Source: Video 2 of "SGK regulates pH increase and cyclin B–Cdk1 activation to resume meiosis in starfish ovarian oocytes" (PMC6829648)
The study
The authors work with fully grown oocytes of the starfish Asterina pectinifera, arrested in prophase of meiosis I with a large nucleus called the germinal vesicle (GV). The hormone 1-methyladenine (1-MA) is the natural signal to resume meiosis. They test the roles of the kinase SGK and of intracellular pH in the response.

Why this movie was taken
It is one of four matched movies (normal artificial seawater, or intracellular pH held at about 6.7, 7.0 or 7.2). Here an isolated oocyte was kept in sodium-free seawater with ammonium acetate to hold its pH at about 6.7, the value in unstimulated oocytes in the ovary, then given 1-MA. Single panel, transmitted light (DIC), no fluorescent marker, focused on the equator of the GV region. Focus was reset by hand at several times (including 0:04:30, 0:20:40 and 0:24:00), so sudden changes there may be refocusing. One image every 10 s; the printed clock is time from 1-MA addition, from -3 min to 1 h 20 min. Scale bar 25 µm.

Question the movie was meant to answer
What happens to the GV region and the surrounding cytoplasm after 1-MA when pH is held at 6.7, and when?

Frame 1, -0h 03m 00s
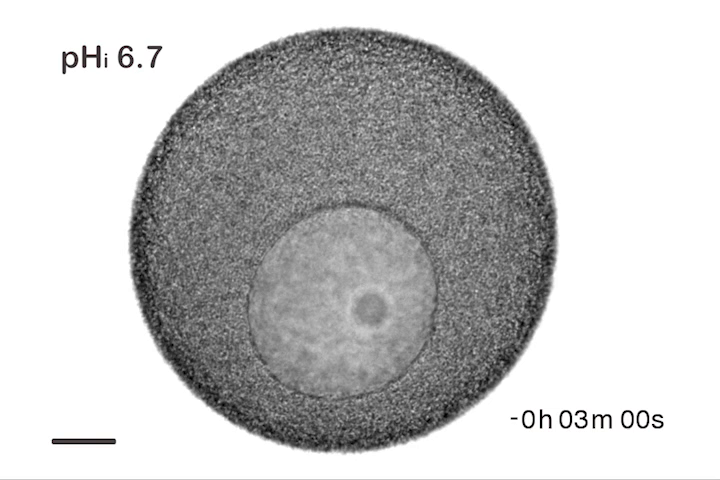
This fully grown starfish oocyte is holding in prophase of meiosis I: its germinal vesicle (GV) is intact, about 73 µm across in a cell of about 168 µm, with a smooth, sharp envelope and one large nucleolus. The GV looks clear because the envelope keeps yolk granules and organelles out of the nucleoplasm, while the cytoplasm around it is densely and evenly granular. The GV sits off-centre, and the cortex nearest it is presumably the animal pole, where polar bodies would normally form.

From other work, 1-MA acts at the oocyte surface through G-protein βγ and PI3K to activate SGK, which phosphorylates Cdc25 and Myt1 and so switches on cyclin B–Cdk1; Akt, once given this role, cannot do it in vivo (PMC7072822). SGK also drives Na⁺/H⁺ exchange, which raises intracellular pH. Active Cdk1 then disassembles nuclear pores and lamina, so the GV breaks down, its contents mix with cytoplasm, and a spindle can assemble.

Here sodium-free medium removes the exchanger's driving ion and ammonium acetate clamps pH near 6.7, so the experiment separates the kinase signal from the pH rise. It asks which steps of GV breakdown still proceed, and when. Three minutes before hormone, the uniform cytoplasm and unbroken envelope give the arrested baseline.

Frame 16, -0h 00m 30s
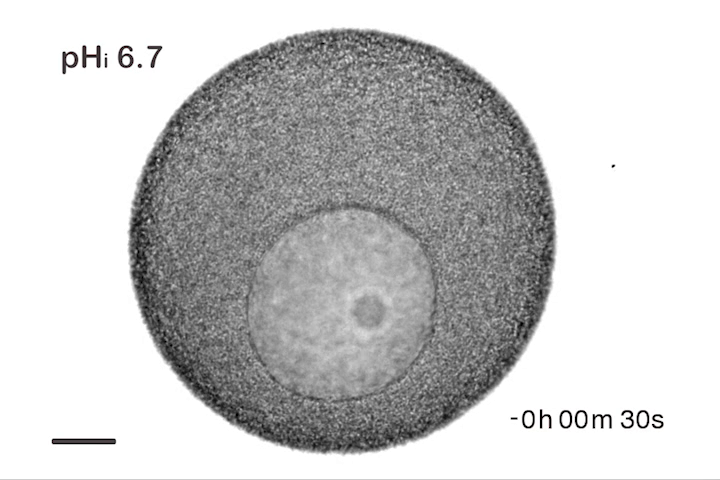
The oocyte stays in prophase arrest through these last minutes before hormone. Its GV envelope remains smooth and continuous, the single nucleolus keeps its size, outline and place, and yolk granules are still fully excluded from the nucleoplasm. The cytoplasm around the GV stays evenly granular, and the cell and GV keep their round shapes. The very slight displacement by the end carries cell, GV and nucleolus together, so it is not nuclear migration.

This tells us that sodium-free seawater with ammonium acetate does not visibly trigger GV breakdown or swell the cell over 2.5 min. Presumably cyclin B–Cdk1 is still held inactive by Myt1's inhibitory phosphorylation, as known from other work in starfish oocytes, though the images cannot report kinase activity. The stable baseline makes later changes easier to attribute to 1-MA, although so short a control cannot exclude slow effects of the medium.

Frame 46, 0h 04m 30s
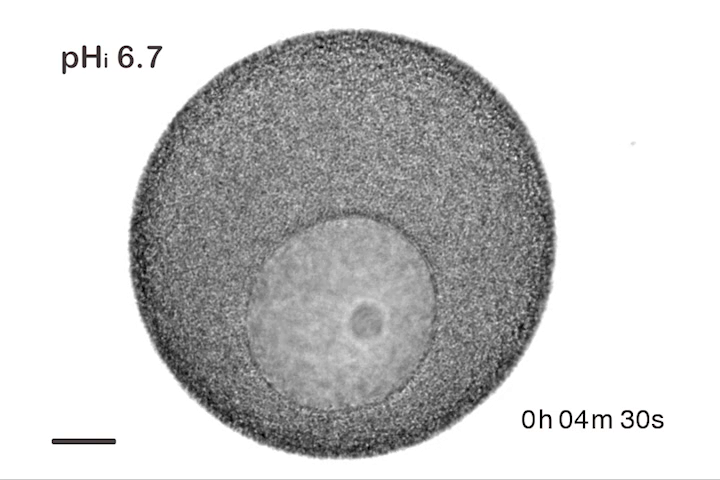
The oocyte is now in the silent signalling phase after 1-MA: 4.5 min into hormone, the GV has not begun to break down. Its envelope is still continuous, yolk granules stay outside the nucleoplasm, the nucleolus keeps its size and edge, and the cytoplasm remains evenly granular. The lower envelope softens slightly and gradually, without any sudden step, as slow focal drift would make it, so this is not evidence of disassembly.

This lag is expected. In other work on starfish oocytes, PI3K-dependent activation of SGK and then cyclin B–Cdk1 takes minutes, and envelope breakdown comes about 18–22 min after hormone (PMC5004895). The kinase cascade is probably under way here, but DIC cannot show it, so nothing yet separates a pH effect from normal delay.

The GV and nucleolus end about 2–3 µm nearer the adjacent cortex. Part of this shift was gradual, but slight cell rolling or refocusing could produce it, so active nuclear migration is unproven.

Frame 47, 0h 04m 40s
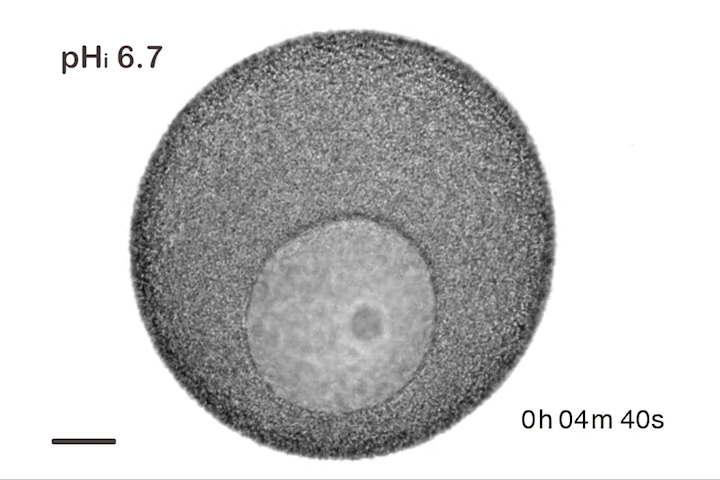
The oocyte has not visibly moved on from the signalling lag: 10 s later its GV is still whole, with yolk granules kept out of the nucleoplasm and a single nucleolus of the same size in the same place. The envelope now reads as a crisper, continuous line around the whole GV, including the side facing the nearby cortex, where it had looked soft. A disassembling envelope would not restore itself in seconds, so this supports the earlier reading that the softness came from focus.

The granule texture also changes across the whole cytoplasm at once, and the nucleolar rim looks less sharp. Both fit a slightly different optical plane at the refocus rather than cytoplasmic reorganisation or nucleolar dissolution. If 1-MA signalling toward SGK and cyclin B–Cdk1 is under way, as is probable, it has not yet produced a structural change visible by DIC at pH 6.7.

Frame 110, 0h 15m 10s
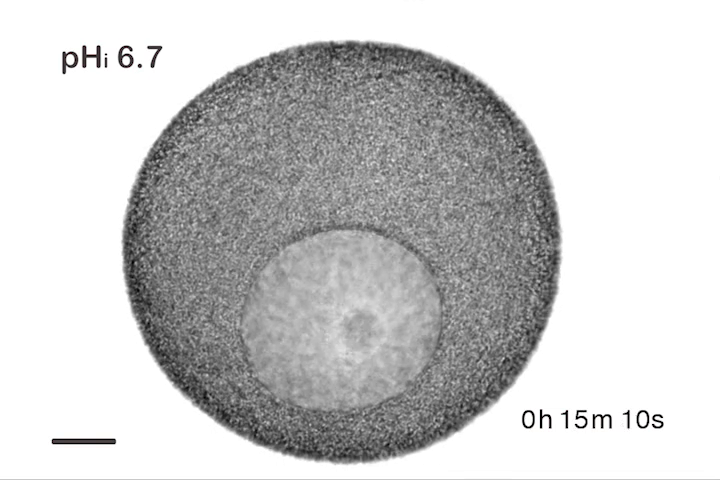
By 15 min the oocyte has begun to change shape, but its GV has not broken down. Until about 10 min cell and GV are nearly unchanged. Then, over about 5 min, the GV widens to about 78 µm and shortens from 77 to 71 µm along its axis toward the adjacent cortex, while the cell flattens more mildly in the same direction. The envelope stays continuous and yolk granules remain outside, so this is deformation of a sealed nucleus, not leakage.

One probable cause is altered cortical or cytoplasmic tension downstream of 1-MA: in other work, starfish oocytes soften before GV breakdown. If so, part of the response is proceeding at pH 6.7, although rolling of a slightly non-spherical cell could contribute.

The nucleolus keeps its size but ends paler and blurred, which could be early disassembly or focal drift. The gap between GV and nearby cortex has widened slightly, to about 20 µm, so the earlier small shift has not become sustained migration.

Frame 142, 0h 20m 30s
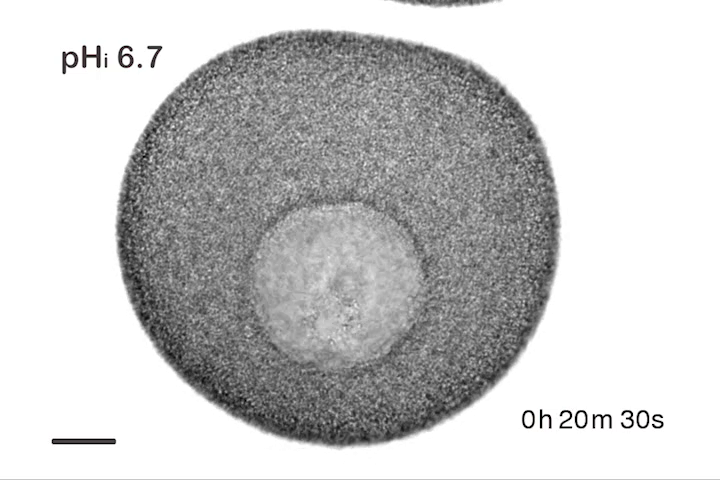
GV breakdown starts in this interval at pH 6.7, about 18.5 min after 1-MA. The envelope stays crisp and the clear region about 74 × 70 µm until 18:20. By 18:50 the outline has buckled, most clearly on the cortex-facing side, and within two minutes the margin turns fuzzy and the clear region falls to about 67 × 63 µm. In other work, starfish nuclear pores disassemble first, then an F-actin shell inside the envelope ruptures it within about two minutes (PMC7028370), and this shell still forms at pH 6.7 (PMC7072822). Such a rupture would fit this sudden change, although actin is not visible. The matched oocyte in normal seawater, filmed at fixed focus, shrinks just as abruptly when its envelope goes, so focal drift probably explains only part of it.

The nucleolus pales from its centre and becomes patchy. Coarse particles gather beside it, on the cortex-facing side, from about 15:30–16:00, well before the envelope loses its edge, so they are unlikely to be yolk granules entering through a rupture. They could be condensing chromosomes, nucleolar material or structures above or below the plane. Most yolk remains outside, so bulk mixing has not occurred.

The GV-cortex gap grows from about 21 to 33 µm, through both recession and shrinkage, and nearby cytoplasm moves with the GV away from that cortex. The cell also flattens on the side facing a neighbouring cell, so its shape change need not be wholly hormone-driven.

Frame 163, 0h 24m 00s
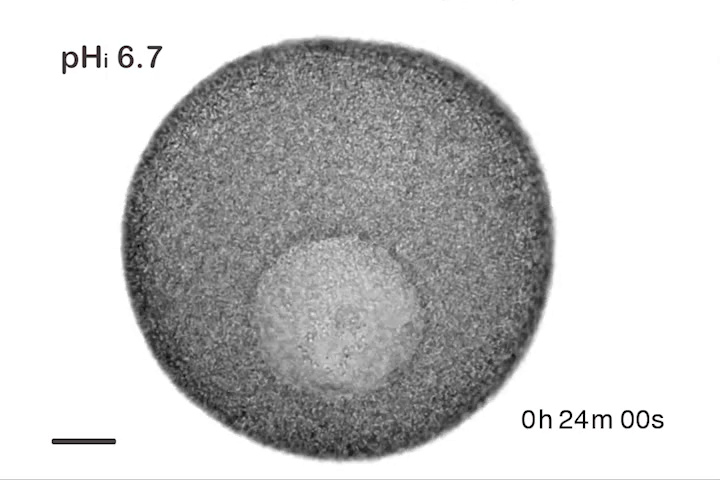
The GV has lost its smooth boundary at pH 6.7, but bulk mixing has still not happened by 24 min. From 20:40 no envelope line can be followed: the edge is ragged, indented on the cortex-facing side, and granules interdigitate with it. This fits rupture of an envelope weakened by Cdk1-driven pore and lamina disassembly. DIC alone cannot show when it became permeable. Even without a sealed envelope, the nucleoplasm could exclude yolk as a cohesive mass.

The clear region is about 55–62 µm across at every focal setting here, against about 73 µm at 15 min, so loss of the envelope came with real shrinkage; only the step from about 56 to 62 µm at the 24:00 refocus is focal. Granules have probably moved into the rim of the former nuclear space, or its contents have compacted.

A ring-like nucleolus about 13 µm across is plainly present at 20:40 and persists, more faintly, to 23:50, so it outlasts the envelope edge. The coarse particles reappear only with the 24:00 refocus, so they probably lie in another plane.

The cell rounds up again, and its cytoplasm and GV shift together toward the nearby cortex (gap about 27 µm at the end). Relaxation as the neighbouring cell moves off, rolling or focus could contribute.

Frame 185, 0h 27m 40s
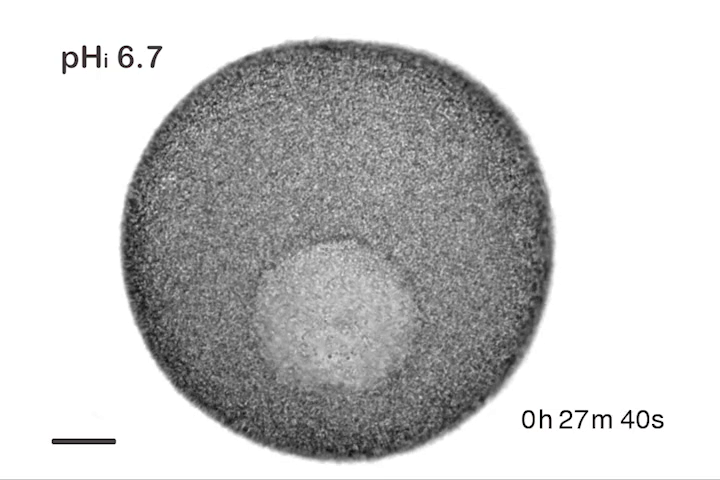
The GV region is holding together at pH 6.7: nearly 7 min after its margin became ragged, the nucleoplasm is still one clear mass. Its width hardly changes (about 63 to 61 µm), while it shortens slightly toward the nearby cortex (about 61 to 58 µm). On that side the boundary becomes blurred and flattened, consistent with some local granule entry, though a gradual focus drift could look similar. The opposite margin stays better defined, and the bulk cytoplasm shows no streaming.

The nucleolus fades from a faint disc to a barely distinguishable patch with no abrupt jump, which fits progressive dissolution, but its earlier focus-dependent appearance calls for caution. The coarse particles thin out but some persist beside it.

Probably the envelope has ruptured while the nucleoplasm, perhaps as a gel, resists dispersal. This cohesion is not in itself abnormal, because the matched oocytes at pH 7.0 and 7.2 also keep a clear mass for the first 7–10 min after their envelopes go. A low-pH effect on mixing cannot yet be read here.

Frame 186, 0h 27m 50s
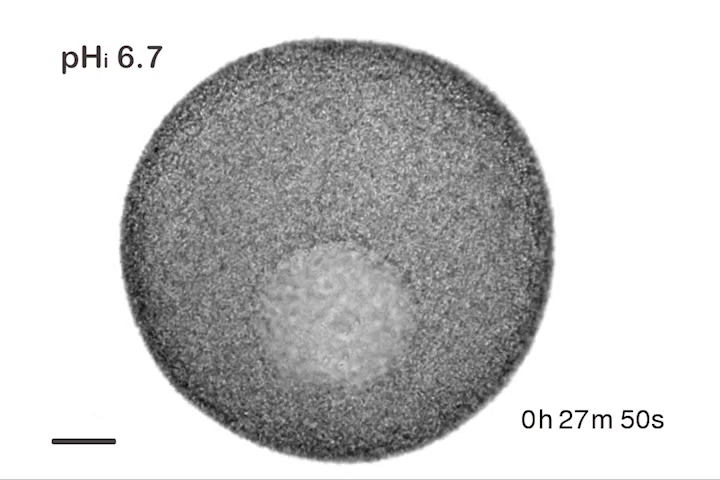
The oocyte probably has not changed in these 10 s: its nucleoplasm still holds together as one clear mass about 60 µm across, and yolk granules have not flooded in. Granule texture alters throughout the cell at once, and the coarse particles beside the nucleolus swap dark centres for pale spots in about the same place, which points to a new focal plane rather than reorganisation.

In this plane a faint oval or ring, roughly 10 µm across, lies where the nucleolus had been fading. A nucleolar remnant therefore probably persists, so the previous note's "progressive dissolution" was partly focal drift.

The nucleoplasm now looks mottled. This could be material entering through a weakened envelope, envelope fragments, or out-of-focus granules above or below; one frame cannot separate these. The margin remains irregular but recognisable, consistent with a weakened envelope around cohesive contents at pH 6.7, and mixing is still minimal.

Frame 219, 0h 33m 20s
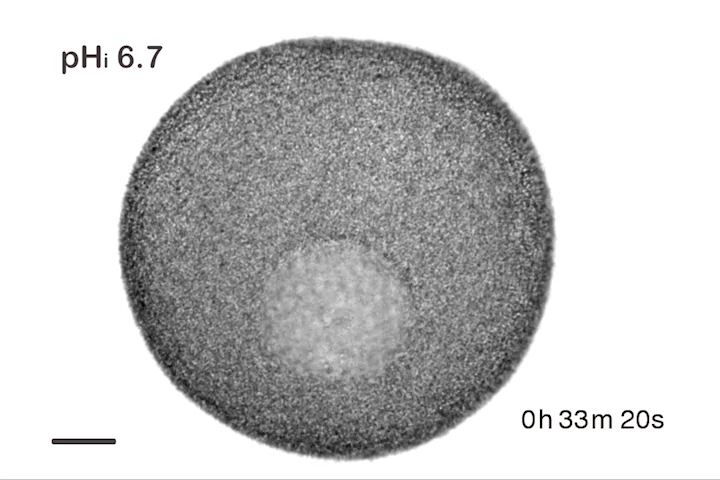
The nuclear region is persisting as a compact mass rather than dispersing: more than 12 min after its margin first became ragged, yolk granules still have not filled it at pH 6.7. It narrows gradually from about 60 to 57 µm, while its length toward the nearby cortex changes little (about 56 to 54 µm). Peripheral granule entry, slow compaction or focal drift could each cause so small a decrease, and the surrounding cytoplasm shows no streaming.

The nucleolar remnant dwindles to a faint dark oval about 6–7 µm long, and the mottling softens without spreading inward as a granule front. This weakens the idea that the mottling was bulk cytoplasmic entry. A few particles remain near the cortex-facing margin.

The cell outline holds to about 1 µm, so no cortical contraction accompanies this phase. Losing the smooth envelope edge therefore has not been enough for rapid mixing. Low pH may keep the nucleoplasm cohesive or limit cytoskeleton-driven mixing, but incomplete envelope disassembly also remains possible.

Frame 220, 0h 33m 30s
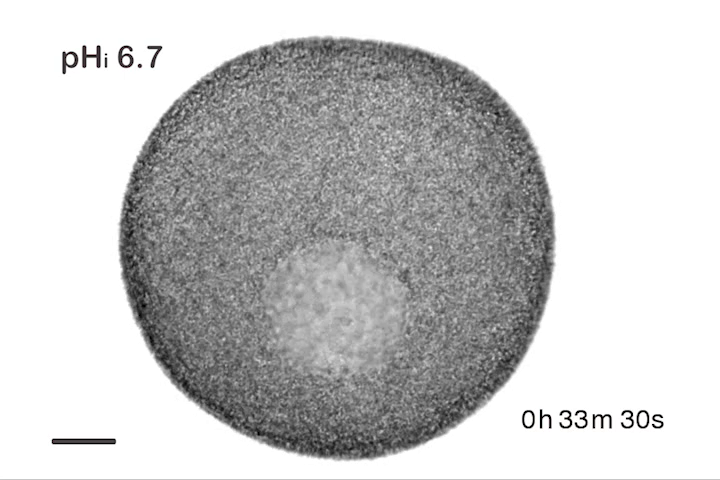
The oocyte probably has not changed in these 10 s: its nuclear region remains one compact clear mass, still about 56 µm across, in the same place, with yolk granules largely excluded. Granule texture shifts across the whole cytoplasm at once while cell shape stays the same, so a new focal plane is the likely cause rather than sudden mixing.

In this plane the mottling is crisper and extends through most of the nuclear region. The previous note's softening was therefore probably focal drift, and should not count against material having entered. The mottles are coarser and paler than yolk granules, so they could be envelope fragments, condensed nucleoplasm or out-of-focus granules. The margin is uneven but recognisable, which fits a weakened envelope around cohesive contents.

The same small dark oval, about 6–7 µm long and now partly ringed by a pale arc, lies near the former nucleolus in both planes. It is probably a nucleolar remnant about half the original width, so the nucleolus appears to be shrinking slowly at pH 6.7 rather than gone.

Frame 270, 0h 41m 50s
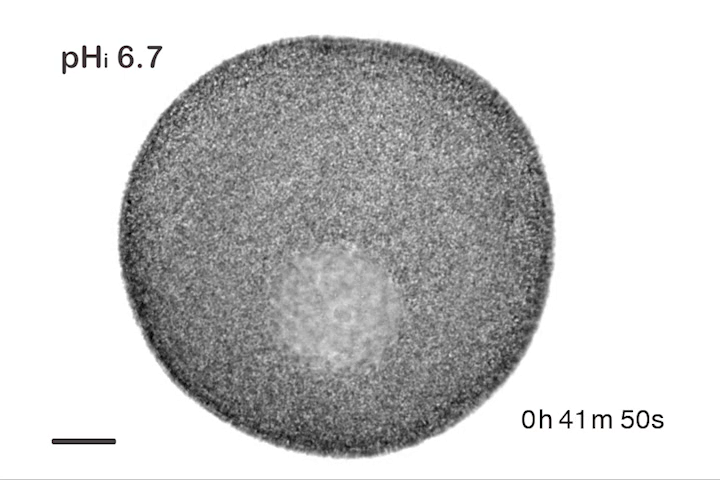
The nuclear region is still giving way slowly at pH 6.7: at nearly 42 min its contents remain one cohesive mass, more than 20 min after the smooth margin was lost. The clear area narrows gradually from about 57 to 52 µm, but shortens only from about 54 to 52 µm toward the nearby cortex. The gap on that side stays at about 32–34 µm, so the mass is not migrating to the cortex. Its edge becomes more graded, especially on the flanks, which fits yolk granules slowly eroding the periphery, although compaction or focal drift could contribute. The surrounding cytoplasm shows no directed streaming, and the cell outline is steady.

The mottling persists without becoming yolk-like, so material already inside is probably not bulk cytoplasm. A small ring, about 7 µm across, is distinct near the former nucleolus at the end, so a shrunken nucleolar remnant probably still survives. Envelope weakening and dispersal of its contents therefore appear separable here, but only the matched oocytes can assign the delay to pH.

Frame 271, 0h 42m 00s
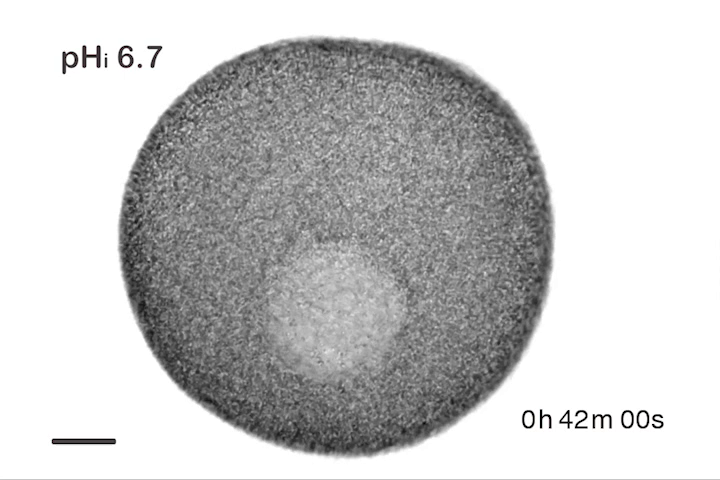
The oocyte probably has not changed in these 10 s: its nuclear region is still one cohesive clear mass with yolk largely excluded, and the cell outline holds. Granule texture and the look of the cortex change throughout the cell at once, which points to a new focal plane, not sudden mixing.

In this plane the clear mass measures about 53 µm across instead of 49 µm. Contents that were dispersing would not re-expand in seconds, so the previous note's narrowing, read as peripheral erosion, was at least partly focal drift. The mass has changed little since 33 min, which makes the persistence at pH 6.7 more striking.

The small ring is no longer visible, so whether a nucleolar remnant survives remains open. Fine specks now dot the nucleoplasm, with a few coarser particles toward the nearby cortex, as in earlier planes. They may be nucleolar or envelope fragments, or sparse granules that have entered, but they are too few to be bulk cytoplasmic invasion.

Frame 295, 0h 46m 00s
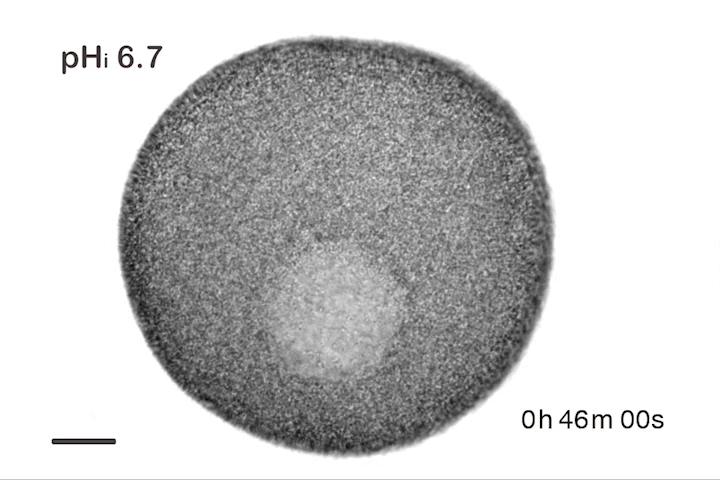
The nuclear region is in a near-standstill at pH 6.7: over these 4 min the clear mass stays about 53 µm across and about 31 µm from the nearby cortex, and no front of yolk granules advances into it. This steadiness supports the correction that the earlier narrowing was largely focal. Some 25 min after the smooth margin was lost, the contents are still neither dispersing nor migrating as a body.

The fine specks in the nucleoplasm change position and contrast from one moment to the next, without net inward flow or accumulation. They may be small fragments jostling in a fluid or loosely gelled nucleoplasm, though slight focus drift would look similar. An irregular clump persists at the margin facing away from the nearby cortex, possibly folded envelope remnant or clustered granules.

With no visible streaming in the cytoplasm and a steady cell outline, there is little sign of active forces that would mix the two compartments. Residual envelope barriers could also be holding yolk out.

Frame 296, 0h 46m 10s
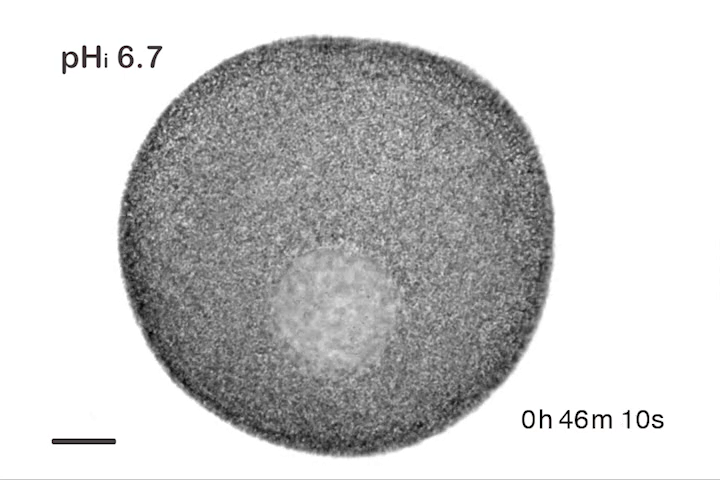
The oocyte probably has not changed in these 10 s: its nuclear contents remain one clear mass in the same place, yolk granules are still largely excluded, and the cell outline holds. Granule texture changes through the whole cytoplasm and cortex at once, which fits a new focal plane, so the mass's slightly smaller outline is not evidence of compaction.

In this plane the mass has a rounder, smoother edge, clearest on the side facing away from the nearby cortex, where the irregular clump is no longer distinct. No dark envelope line like that before 18 min has returned. The matched oocyte at pH 7.2 also keeps a round clear mass for about 10 min after its envelope goes, so a rounded interface does not require a membrane: a cohesive nucleoplasm meeting cytoplasm without mixing would suffice, although residual lamina or membrane cannot be excluded. The nucleoplasm is blotchy, with no distinct nucleolar ring; its patches are coarser than yolk granules, so they do not show bulk cytoplasmic entry.

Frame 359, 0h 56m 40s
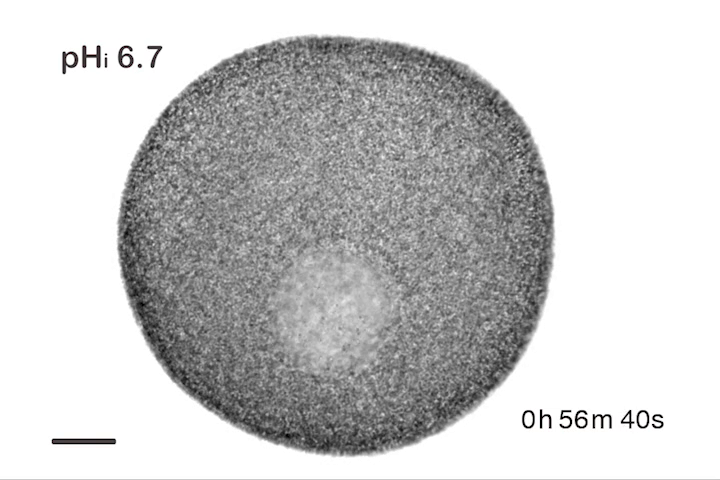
The nuclear contents disperse only very slowly at pH 6.7: almost an hour after 1-MA, they still form one cohesive clear mass, about 47 µm across and 31 µm from the nearby cortex. The mass narrows by only about 3 µm in 10 min while its edge grows softer, which could be slight peripheral mixing or focal drift. No yolk front sweeps in and the cytoplasm is almost motionless. The broad mottling persists, and the few dark specks in the nucleoplasm neither multiply nor gather toward the cortex.

A mass this stable probably lacks an active mixing force. In other starfish work, a contractile actin network normally carries chromosomes toward the animal pole within minutes of envelope breakdown (PMC5788506). At a clamped pH of 6.7, Cdk1 activation and the actin shell that fragments the envelope still occur, but chromosome transport and spindle formation are blocked (PMC7072822). Failed network contraction would fit this stillness, but actin is not visible, and residual envelope or a gelled nucleoplasm could also hold the mass together. No spindle or polar body is evident, although DIC in this plane could miss chromosomes and a small spindle.

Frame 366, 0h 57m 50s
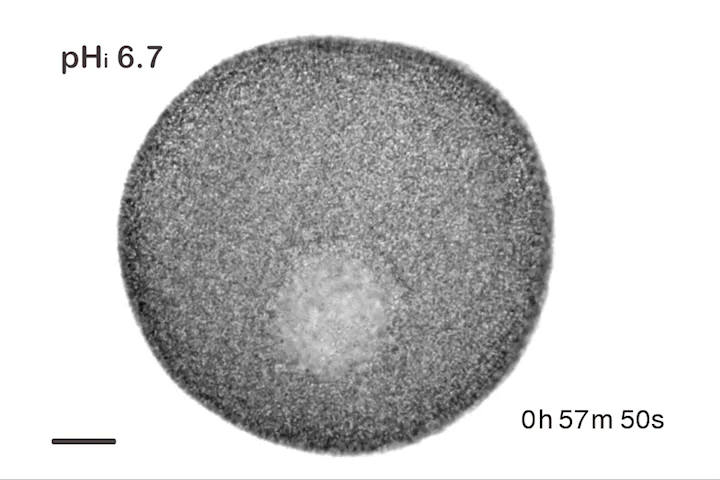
The nuclear contents remain one cohesive clear mass at pH 6.7. For the first minute the mass holds its width, about 46 µm, and its place, and no yolk front or streaming appears. In the last 10 s granule texture changes through the whole cytoplasm and cortex at once while the cell outline holds. This points to a new focal plane, and the mass keeps nearly the same width in it, so neither plane shows sudden compaction or mixing.

In this plane the margin is ragged, with granules indenting it, and a few short dark strands lie just outside it on the side facing away from the nearby cortex. They could be envelope remnants or chance alignments of granules. The dark specks in the nucleoplasm are now mostly indistinct, probably because they lie out of focus, while the pale mottling persists. Granules may interdigitate at the edge, but the interior still excludes bulk yolk.

